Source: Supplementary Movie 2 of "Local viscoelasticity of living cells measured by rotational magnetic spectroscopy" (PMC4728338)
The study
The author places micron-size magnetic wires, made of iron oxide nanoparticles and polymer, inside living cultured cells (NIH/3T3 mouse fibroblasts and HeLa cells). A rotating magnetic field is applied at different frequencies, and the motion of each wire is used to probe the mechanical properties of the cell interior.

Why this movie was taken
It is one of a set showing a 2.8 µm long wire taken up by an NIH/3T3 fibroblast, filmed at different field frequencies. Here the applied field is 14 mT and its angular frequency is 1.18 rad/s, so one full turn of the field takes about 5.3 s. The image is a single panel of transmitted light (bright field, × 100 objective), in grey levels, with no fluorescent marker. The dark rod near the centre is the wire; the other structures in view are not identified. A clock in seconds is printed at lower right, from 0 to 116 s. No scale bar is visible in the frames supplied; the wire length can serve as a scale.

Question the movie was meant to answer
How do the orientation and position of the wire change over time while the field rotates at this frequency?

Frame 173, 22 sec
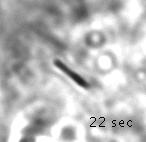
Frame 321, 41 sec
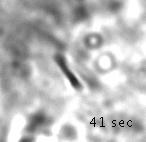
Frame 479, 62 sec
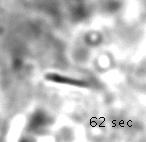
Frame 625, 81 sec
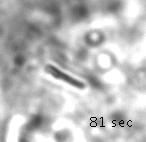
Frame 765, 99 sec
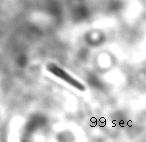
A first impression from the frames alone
Both holding periods coincide with wire tip contact with an organelle-like body, and both flow episodes with leaving it. During the first hold (about 10-32 s) the swing brings the tip to the elongated body. During the second (about 57-84 s) the thin tip repeatedly reaches the dark body beside it (frames 437, 479, 539, 591, 616, 642). Flow dominates when the swing moves off these places, and the dark body is clear of the wire by frames 796-899. My inference is that discrete obstacles set preferred swing ranges, so intermittency reflects organelle-scale structure and not time-varying viscosity. Contact is only apparent in projection, and frame 719 still touches during the second flow episode, so the match is imperfect.

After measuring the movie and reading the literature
Wire often creeps on despite apparent organelle contact
In one movie of a magnetically driven wire inside a cell, the wire tip appeared to touch a nearby dark body in all 19 stalled swings but also in 12 of 19 advancing ones, so apparent contact alone does not explain the stalls.

A superparamagnetic wire in a field turning too fast to follow swings forward, snaps back and creeps a little each cycle. The first reader saw creep come in bursts separated by holds, and proposed that holds occur when a tip meets a visible body and flow when it leaves.

The cause cannot be tested here: there is one wire, no depth, no label and no perturbation. What can be tested is the coincidence.

The bursts are real in this movie. 41 tracked swings gave net rotations of -0.1, 12.7, 1.8 and 7.0 degrees per cycle in successive hold, flow, hold, flow blocks. Movie 3 also alternates.

Contact is not sufficient. With outlined bodies, 12 of 19 flow cycles are still in apparent contact. Cycles 16-18 reach the dark body yet average 17.1 degrees; the clear cycles 35-40 average only 6.7. Net rotation is uncorrelated with minimum distance (rho 0.06), which is the reader's own refutation criterion.

A weaker version survives. All 19 hold cycles are in contact, and none of the 7 clear cycles turned less than 3 degrees, against 16 of 34 contact cycles. This points toward contact being necessary. But the clear cycles form two stretches, a circular shift gives p 0.12, and tighter outlines remove the pattern: 6 of 14 clear cycles then stall. I leave it undecided.

Local slowing near the elongated body in the first hold is ambiguous. The angle of fastest motion follows the swing overall, as elastic turning predicts, but stays near 97 degrees in cycles 11-14, as a local feature predicts. Dark-body motion in step with the wire was larger in the holds than in the first flow, but the wire's halo contaminates it.

Fixed orientation fails as a full explanation: in Movie 3 one orientation drifted at 0.0, 8.5 and 0.7 degrees per second on successive passes.

I lean, without a test, to an elastic cage that sometimes yields. Swing size barely changes between holds and flow, and the paper's gel control swings with zero net rotation. A swing-shape index fits overall (shift p 0.024) but does not separate the second hold from the first flow. The authors' suggestion of time-dependent viscosity remains equally compatible.

The paper plots averages and uneven traces with straight fits, not this frequency. The nearest known result opened is cage hopping of forced beads in nuclei. New here is only the per-cycle count in one wire.

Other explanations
1. Organelle contact as one necessary ingredient (about 20%); as the sole cause (under 5%). For: 19 of 19 hold cycles in contact and 0 of 7 clear cycles stalled; in the first hold forward speed falls from about 19 deg/frame at 100-120 deg to 4-5 at 70-90 deg, absent at these angles in flow 2. Against: 12 of 19 flow cycles in contact, no correlation with distance. The slowing does not settle it: the angle of fastest motion moves with the swing (rho 0.82 over cycles 0-14, expected of an elastic swing), yet stays at 95-99 deg in cycles 11-14 while the swing limit moves on to 31-66 deg (which a local feature would give); scatter about a fixed angle and about the swing limit is equal (8.9 and 9.1 deg).
2. Time-varying viscosity or cell activity, the paper's suggestion (about 27%): fits equally; not separable from cage remodelling here.
3. Field anisotropy or a preferred laboratory orientation (about 4%): Movie 3 holds recur near 80-100 and 40-60 deg modulo 180, which favours it, but an intervening pass crossed these at 8-14 deg/s.
4. Tracking or focus artefact (about 2%): two angle measures agree. Out-of-plane tilt was not measured.

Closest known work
PMC4728338 (source, opened): same wire method and this movie; attributes scatter in averages to time-dependent viscosity; does not resolve holds and flow per cycle or test contact. 
PMC3471959 (opened, passages; nearest in kind): beads in cell nuclei under force hop between cages, with a yield threshold and ATP dependence. Same: caged/hop intermittency under load. Differs: nucleus, translation, constant force; here cytoplasm, rotation, oscillating torque, and no ATP test. 
PMC13733821 (opened, passages): same rotational method in MDCK cells; averages, and says spatial heterogeneity within cells is not captured. 
PMC5638882 (opened, passages): rotation and pauses of motor-driven rod cargo; steric hindrance raised as another plausible explanation, but smooth trajectories made random manoeuvring unlikely. 
Left as new: a per-cycle count of holds and flow in one published movie, and the failure of apparent contact as a sufficient cause.

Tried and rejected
Minimum distance and dwell fraction as predictors of net rotation: no significant relation. Sixteen mask-by-threshold combinations: shift p for fewer stalls when clear 0.12-0.76. In the tightest masks the mean even runs the other way (contact 6.4, clear 3.3). Fixed orientation: same angle gives hold and flow. Small scatter of the clockwise limit in hold 1 (2.4 deg) is not special (2.1 in hold 2, 2.6 in flow 2). Fixed angle of fastest motion versus following the swing: undecided. Organelle motion in step with the wire: largest in hold for the dark body (0.42 px hold 1, 0.28 hold 2, 0.11 flow 1, 0.32 and 0.17 flow 2) and the near elongated body (0.31 hold 1), which favours coupling, but patches lie in the wire's halo, so not usable. Tip finder failed once and was fixed.

